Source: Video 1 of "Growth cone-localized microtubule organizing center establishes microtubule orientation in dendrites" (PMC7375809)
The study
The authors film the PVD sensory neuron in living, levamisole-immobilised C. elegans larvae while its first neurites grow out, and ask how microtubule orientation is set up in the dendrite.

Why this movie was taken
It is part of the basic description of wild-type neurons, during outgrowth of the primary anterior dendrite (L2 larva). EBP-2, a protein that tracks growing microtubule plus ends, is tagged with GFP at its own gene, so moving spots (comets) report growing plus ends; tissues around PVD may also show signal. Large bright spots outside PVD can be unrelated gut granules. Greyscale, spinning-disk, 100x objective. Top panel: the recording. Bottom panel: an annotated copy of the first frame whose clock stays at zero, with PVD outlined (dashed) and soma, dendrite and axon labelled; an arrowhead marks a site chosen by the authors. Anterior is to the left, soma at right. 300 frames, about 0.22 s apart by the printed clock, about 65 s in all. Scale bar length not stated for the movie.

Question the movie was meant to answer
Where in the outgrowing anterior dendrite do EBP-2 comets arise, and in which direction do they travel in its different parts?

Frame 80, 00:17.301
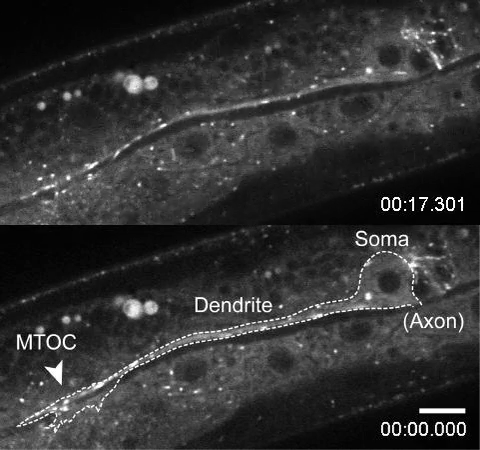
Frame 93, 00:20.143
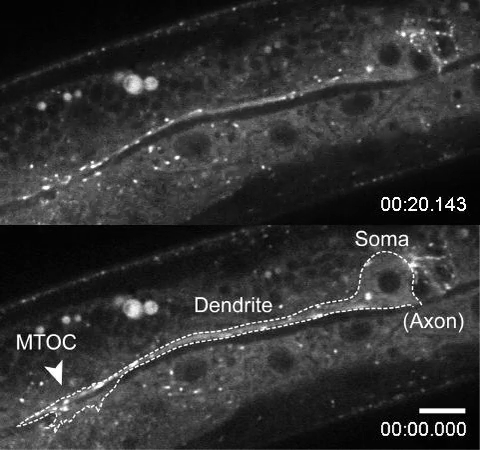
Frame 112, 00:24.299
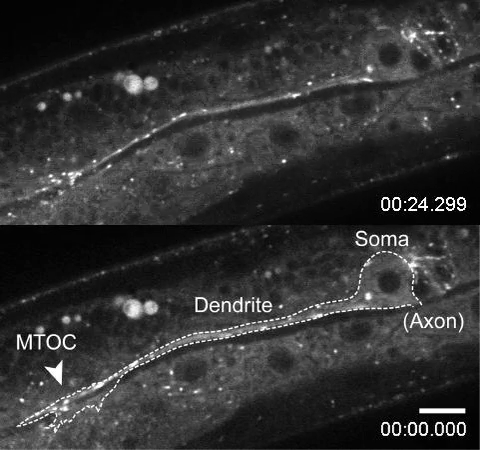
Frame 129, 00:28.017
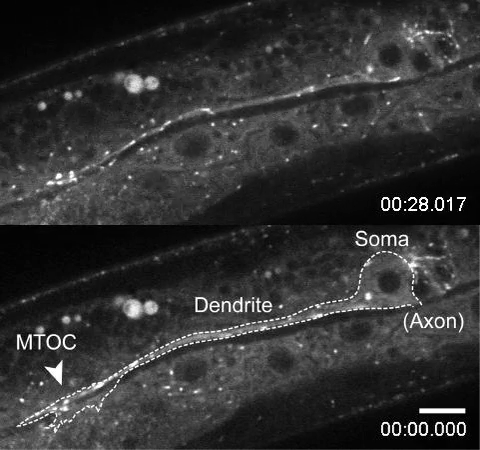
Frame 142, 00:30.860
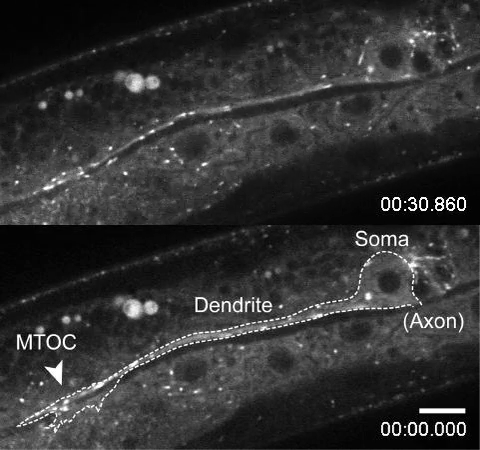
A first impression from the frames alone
The point of divergence is not fixed: tipward comets also start well proximal of the marked MTOC. Around 18-24 s a bright group where the fringe joins the shaft comes apart both ways, and rows of comets stream tipward from it into the MTOC. Around 8 s the split was near the marked site. Inference: either several nucleating units are spread along the distal segment, or one unit moves back and forth on a vesicle or endosome. A moving source could keep pace with the growing tip, which a fixed one could not.

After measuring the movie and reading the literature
Tipward microtubule growth appears at scattered dendrite sites
In one growing worm dendrite, growing microtubule ends heading for the tip first become trackable at places spread over several micrometres, with no sign of one travelling point, which fits the spread-out, mobile nucleating cluster the authors already describe.

The decisive test, whether the proximal comets are newly born, could not be passed. None of 8 proximal tipward tracks began at a site that had been dark just before, and only 2 of 21 others did, so crowding hides births everywhere. What follows concerns where tracks first appear, in one animal.

A dendrite of this worm neuron fills with microtubules whose growing ends face the cell body. The paper explains this by a nucleating centre riding near the growing tip. The first reader saw tipward growth beginning well behind the marked centre, and proposed several units or one moving unit.

Tipward tracks do appear behind the mark. I straightened the dendrite, made kymographs in three lanes and tracked comets inside the authors' outline. Of 29 distal-dendrite tipward tracks, 18 began within 55 px of the tip and 8 at 70-90 px; the mark is at about 50. The 8 recur in all five tracker settings and lie about 2-4 µm behind the mark on an inferred scale. They are a weak set: 5 of 8 run along the ventral fringe, 4 of 8 move 10 px or less, and only one, at frame 90, is clearly on the shaft and longer than 8 px. In frames 80-142 there are two, not rows.

The divergence point did not travel. Start position shows no trend with time (n=29), the main change of direction stays at 40-57 px in 9 of 10 windows, and a fringe track is present at about 81 px from the first frame. Part of the bright group that seemed to come apart is a comet passing toward the soma. One shuttling source would usually have to jump several micrometres in about two seconds.

The likeliest reading is a broad start zone with more than one active unit, some tracks being regrowth. It is inferred: nothing here marks gamma-tubulin or endosomes. The paper already contains it. It plots tipward tracks to about 3.3 µm behind the centre (Fig 1C), widths of about 1-7 µm (Fig 2D), and gamma-tubulin clusters that disperse, advance and regroup (Figs 4 and 6), and its model draws several nucleating endosomes. Keeping pace with the tip is its central claim. Video 6 shows one main cluster with satellites. A later paper builds on it (PMC9714909).

What is left is a possible second start site at the growth-cone neck, unproven. Imaging EBP-2 with GIP-1, as in Fig 2C, and scoring each proximal start for a punctum would decide between trailing endosomes and regrowth.

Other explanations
1. Regrowth of existing microtubules, nucleation on microtubules, or tracker re-detection when comets cross: about 20%. For: 0 of 8 clean births, a somaward comet beside 5 of 8. Against: proximal tracks cluster at s 70-90, with 0-1 from s 95 to 150 per setting, though that stretch is also less crowded. Not excluded.
2. Fringe lobe or neighbouring tissue: about 15%. For: 5 of 8 proximal tracks lie more than 4.5 px ventral. Against: the fringe is inside the authors' PVD outline and the frame-90 track is on the shaft. An overlying cell cannot be excluded without a PVD membrane channel.
3. One source shuttling within 65 s: about 4%. Against: no trend with time, implausible jump speeds, main crossing stable. Fast jumps of part of the RAB-11 cluster are in the paper's plots, so it is not zero.
4. Drift, splice or compression: about 1%.

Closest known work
PMC7375809 (source, opened): nearest. Same mobile, dispersing, RAB-11 endosome-based MTOC; the per-comet start positions of this one movie are all that is left, and I do not count them as a new finding.
PMC9714909 (passages read): RAB-11 MTOC vesicles nucleate at the growing PVD tip and move forward with PTRN-1; it asks about CAMSAP and NINEIN.
PMC7067398 (abstract opening only): endosomal Wnt proteins place nucleation at branch points in Drosophila dendrites; different site.

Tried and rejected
Flood-filled outline failed distally; replaced by a hand-read polygon. Rejected: drift or splice, single moving boundary, dependence on tracker settings, all proximal starts being in the fringe (1 clear exception). Uninformative: clean-birth test, which also failed at the distal zone (2 of 21). Cannot be run here: gamma-tubulin or RAB-11 with EBP-2 in this cell, or a tubulin channel to separate rescue from nucleation. Videos 3 and 4 were used only for overall direction.

